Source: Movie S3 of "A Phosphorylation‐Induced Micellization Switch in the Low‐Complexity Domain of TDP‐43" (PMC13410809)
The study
The authors combine simulations, light scattering, electron microscopy and fluorescence imaging to ask how phosphorylation by the kinase CK1δ affects self-assembly of the disordered C-terminal low-complexity domain (LCD, residues 267–414) of TDP-43, a protein linked to ALS and frontotemporal dementia.

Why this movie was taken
It belongs to a set imaging the LCD in different salt or phosphorylation conditions. This one is identified from its file label as unphosphorylated LCD at 500 mM NaCl; the salt is not printed in the frames. There are no cells: purified protein, 50 µM, is freshly diluted into buffer without kinase or ATP, in a glass-bottom well coated with Pluronic to limit sticking to the surface. Red is LD655 dye on a trace (10 nM) of labelled A366C LCD, so it reports where LCD is. Single panel, one spinning-disk confocal plane at the chamber bottom, about 222 µm wide, one frame per 60 s for 60 min; 0 min is the first acquired frame. Scale bar 50 µm.

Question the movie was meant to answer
How is unphosphorylated LCD distributed in solution at this salt concentration, and does that change over an hour?

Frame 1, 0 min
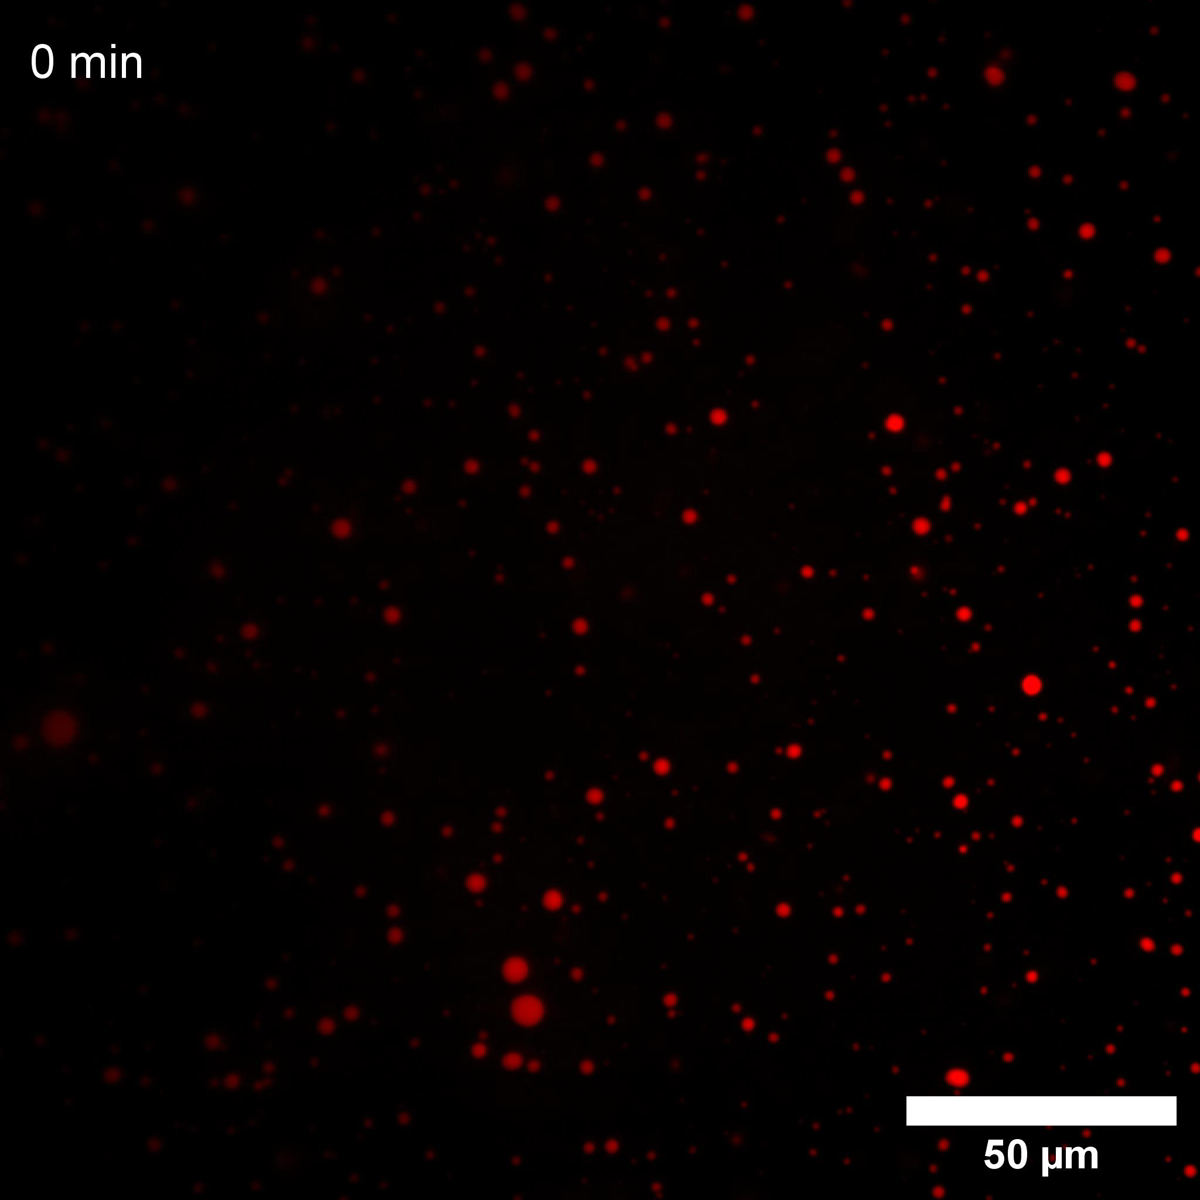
The protein here is the disordered C-terminal tail of TDP-43, acting alone: 50 µM LCD in salty buffer, with about one molecule in 5,000 carrying LD655. From other work, this chain is rich in glycine, serine, asparagine and glutamine and condenses through weak, multivalent contacts among aromatic and aliphatic residues, helped by a short conserved helical segment. It carries few charges, with a net positive balance, so high salt probably promotes condensation by screening repulsion between chains and strengthening hydrophobic contacts. With no kinase or ATP present, the movie tests what the unmodified chain does over an hour, as a reference for phosphorylated LCD.

The LCD has already phase-separated by the first frame: it is concentrated in hundreds of separate bodies, from barely resolved specks to droplets about 6 µm across, with little signal between them. Their round outlines suggest that surface tension shapes them, as in a liquid, though one frame cannot prove fluidity. The wide size range fits nucleation and growth, perhaps with coalescence, before imaging began; a few elongated or paired bodies could be merging or merely touching. Droplets look dimmer and blurrier toward one side, probably from uneven focus or illumination, so this need not mean less protein there.

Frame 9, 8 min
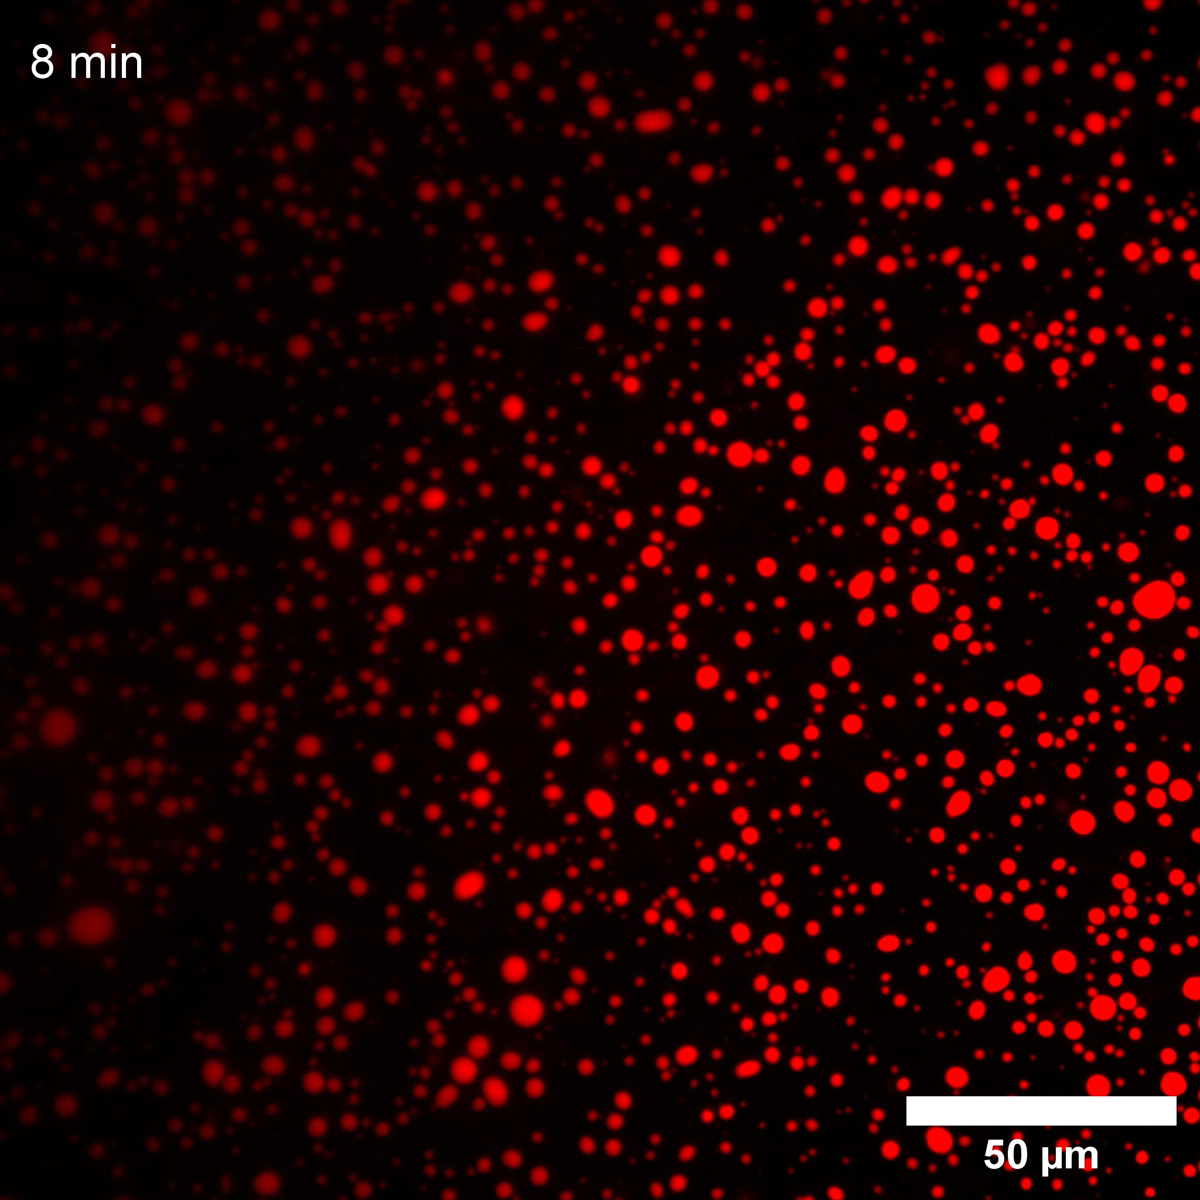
The condensed LCD is collecting on the chamber floor: over 8 min, droplets crowd this plane several-fold more densely. Settling is probably the main cause. Droplets already on the floor, such as the large neighbouring pair, hold their places and widths, while roughly 20 others a minute appear on open floor in the sharply focused half of the field, some of them already large, including one about 7 µm across by 3 min. Protein-dense droplets a few µm wide would be expected to sink tens of µm or more per minute. Continued condensation in the solution above may feed this rain, but a single bottom plane cannot show it.

Settled droplets also brighten by about 40–50% without widening. More LCD, or more of the labelled tracer, may be entering or packing into them, but changes in the dye or the optics could look the same.

Some droplets coalesce. Two touching droplets at 5–6 min form one elongated body by 7 min, which supports fluidity. Yet this body is still elongated at 8 min, and the largest droplet has stayed oval since it took in a small neighbour at 3–4 min. Such slow rounding suggests a viscous or partly gelled interior, or contact lines pinned on the glass despite the Pluronic.

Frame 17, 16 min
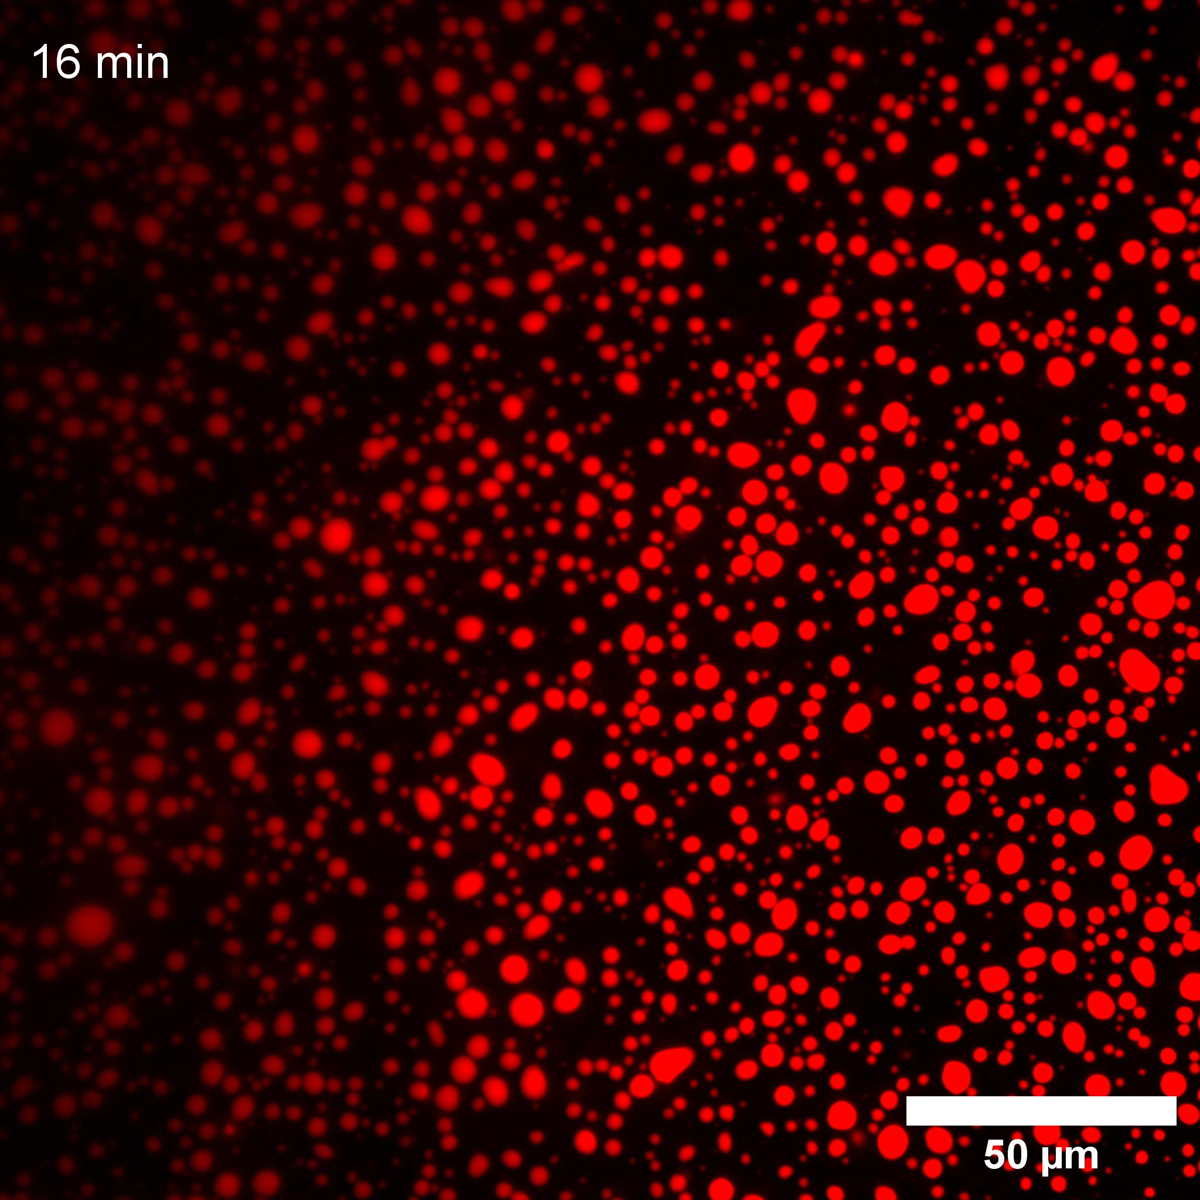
Unphosphorylated LCD keeps collecting on the chamber floor, and its droplets now merge in crowded places. Most of the increase still looks like arrival from above: micrometre-sized droplets appear in open gaps between frames, while many settled ones keep their position and size. Small droplets persist beside large ones, so ripening by exchange through the solution is probably slow compared with settling and fusion.

Close neighbours can wait minutes before joining. A pair near the largest droplet is still two bodies at 13 min but one oblong body by 15 min, and a nearby trio becomes a single angular body over the same interval. Droplets landing on or between them may have bridged the gaps.

Shape relaxation varies: a rod-shaped body at 11 min is much rounder by 12 min, whereas the largest droplet remains oval. At least some LCD condensate therefore flows readily, which makes pinning to the glass a stronger explanation for the lasting ovals than general gelation, though local stiffening remains possible.

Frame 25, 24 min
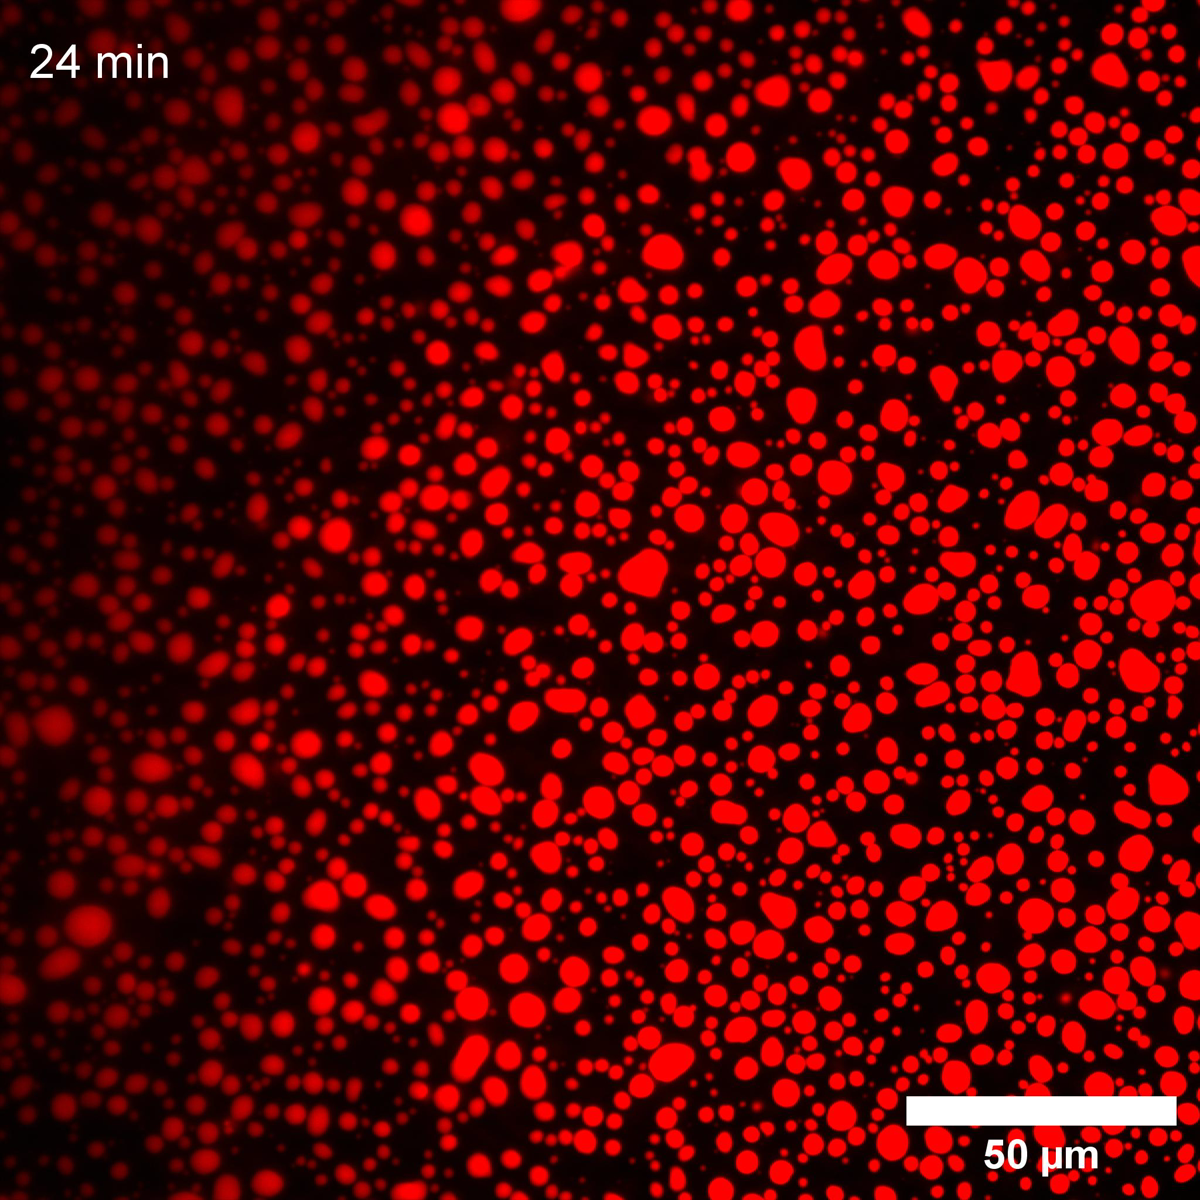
Unphosphorylated LCD is still building up on the chamber floor, but the number of separate bodies levels off while the covered floor grows from about a fifth to a third. Coalescence now removes bodies about as fast as new ones settle, and it does more to enlarge them as crowding brings neighbours into contact. Some arrivals are large: two big droplets lie side by side at 18 min where only smaller ones lay a minute earlier, as expected for condensate coming down from above. They stay apart for about two minutes, join with a small neighbour into a lobed mass by 21 min and pull into a compact, angular body about 9 µm across by 22 min, so their interiors can still flow.

Rounding, however, often stops short. A touching pair fuses into a capsule by 19 min and stays elongated until another droplet broadens its base at 24 min, and a triangular body formed by 20 min keeps its corners. Yet a pointed body from 16 min has smoothed into an oval. Fast joining followed by incomplete rounding fits contact lines pinned to the glass, but gradual stiffening would look similar. No fibrous network is visible at this resolution.

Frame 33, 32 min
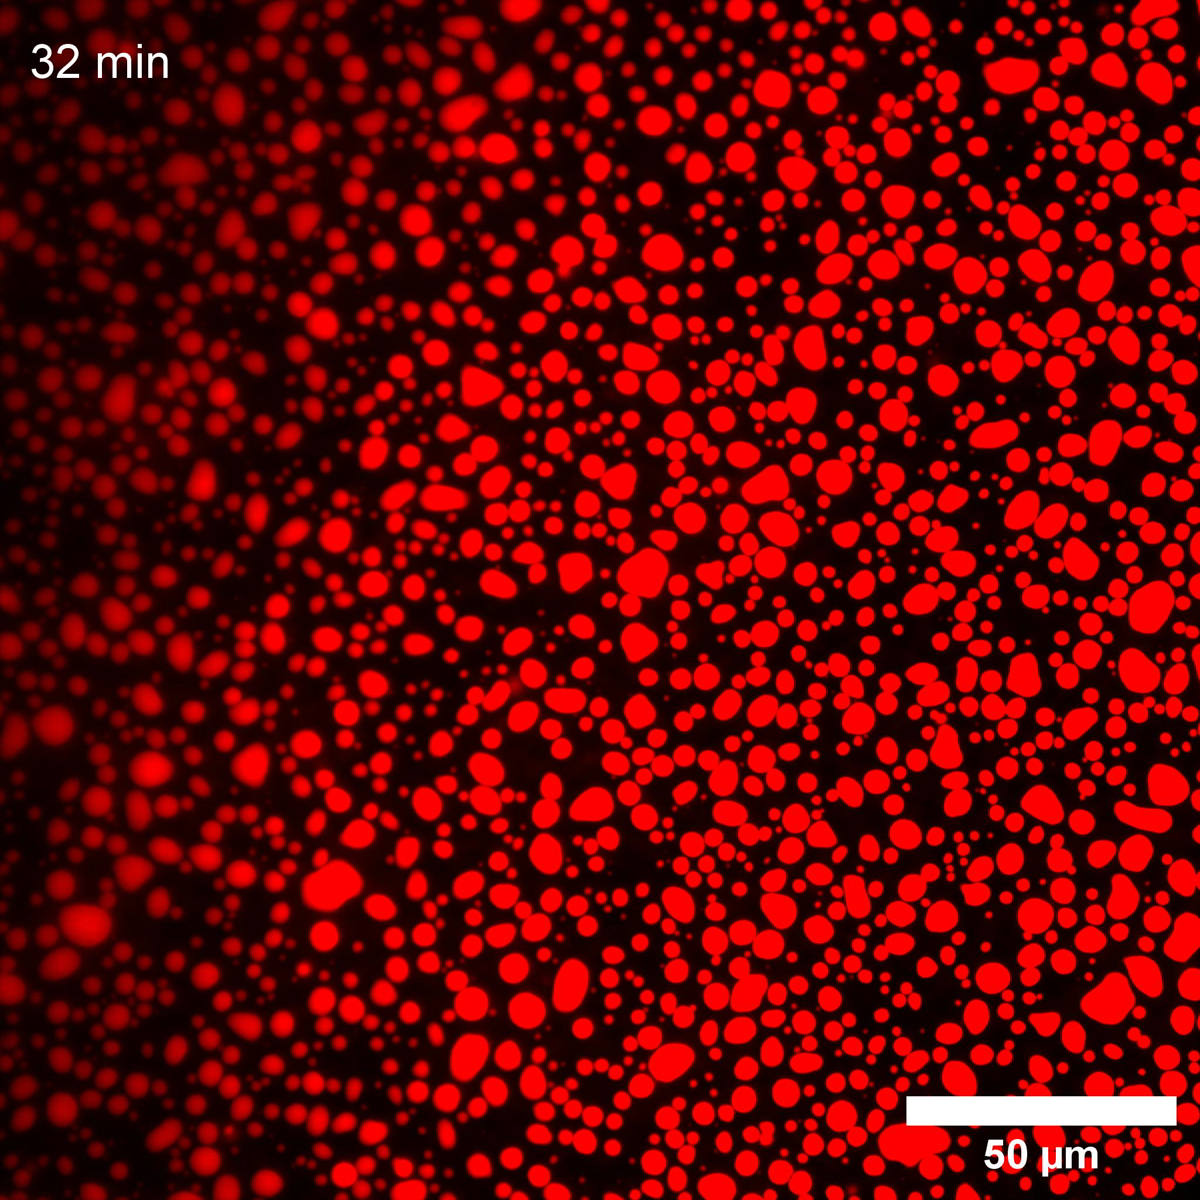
The settled LCD is coarsening mainly by fusion now, and its condensed interior still flows after half an hour. Separate bodies begin to fall in number although they cover more of the floor, and fewer new ones land in open gaps, about 4 or 5 a minute against roughly 20 at the start. Two stacked droplets beside the large angular body become one between 24 and 25 min. Another pair is lobed at 27 min and smooth-edged by 28 min. A newly arrived droplet lies beside a cluster at 29 min, and together they are one body about 10 µm across by 30 min.

Flow stops short of a sphere, though: both merged pairs keep flattened sides or corners at 32 min, and a newly bent rod stands out elsewhere. A free droplet that closes its neck within about a minute should round up within a few more, so this contrast favours contact lines held on the glass over a uniformly stiff interior; a stiffening rim remains possible. Pinning would also explain why a close oval pair stays separate for all 8 min. Small droplets persist beside large ones, and there is still no visible fibrous network.

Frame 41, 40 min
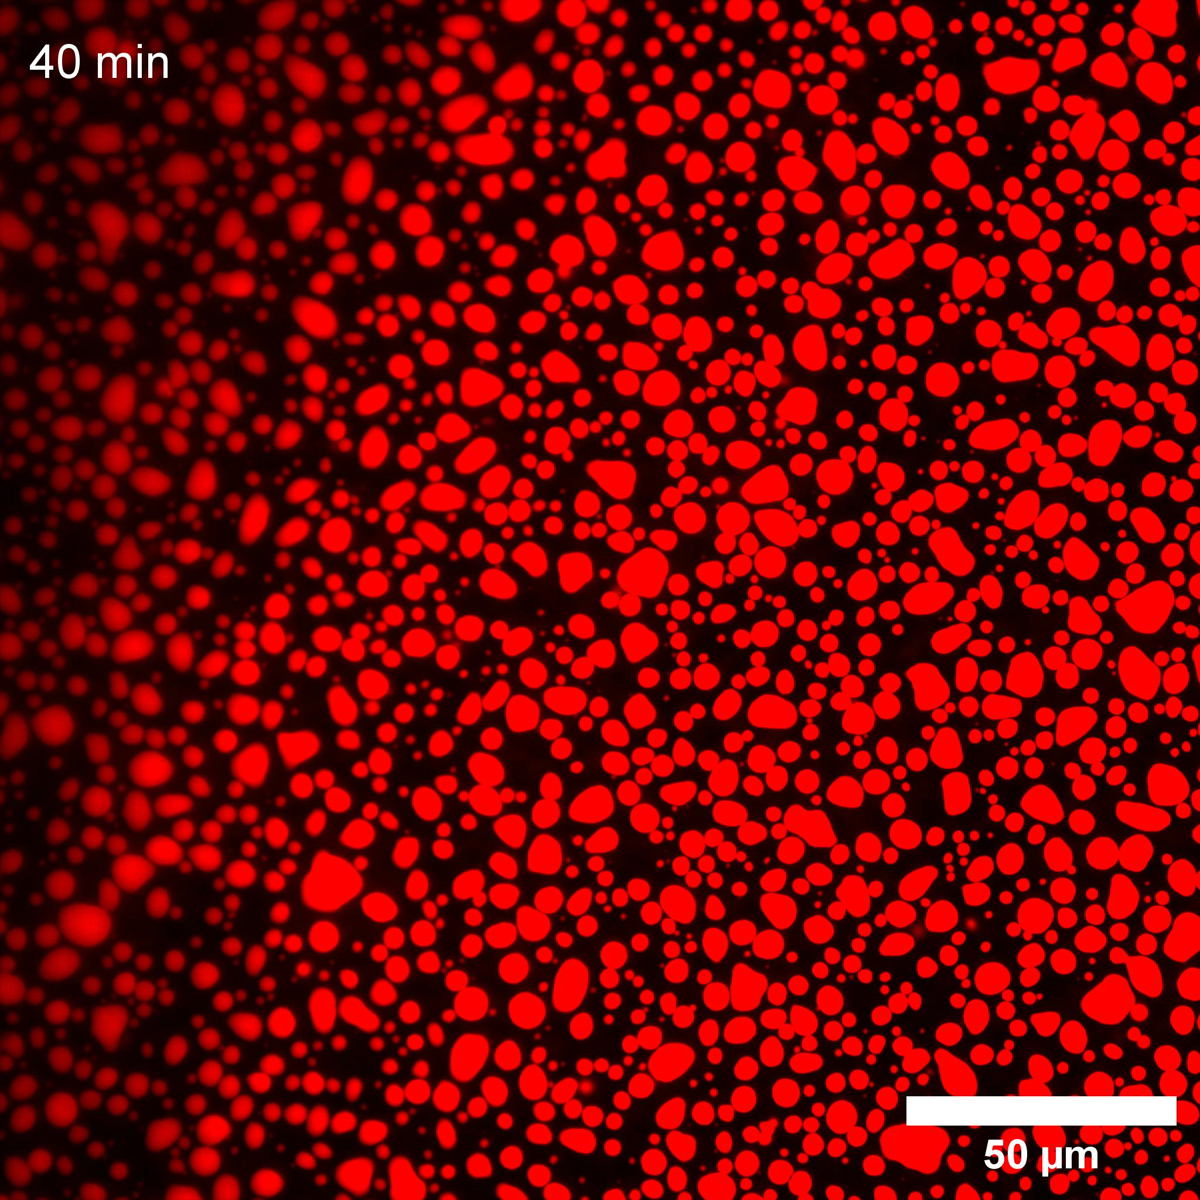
The condensed LCD remains fluid enough to fuse at 40 min, with no obvious slowing of its early shape changes. In the crowded area, a lobed body at 35 min smooths into a plump oblong by 36 min, and a soft-edged droplet that lands among several small ones at 39 min is part of one smooth oblong body with them by 40 min. Fusion keeps outpacing settling, so separate bodies become fewer and larger. At one-minute sampling, this gives no sign of a general, progressive hardening of droplet interiors, although new arrivals could be more fluid than older, settled condensate.

Surface tension still fails to complete the rounding. One triangular body widens by 33 min and keeps its corners through 40 min. Below it, two stacked droplets stay apart until soft-edged condensate settles beside them at 35 min, become a blunt, nearly rectangular body by 36 min and then barely change. Fast smoothing followed by arrest again favours contact lines held by the glass, with a stiffened rim as an alternative. The close oval pair is still separate after another 8 min.

The soft-edged bodies show that condensate is still arriving from above, though more rarely. Small droplets persist in the gaps, and no fibrous network is visible.

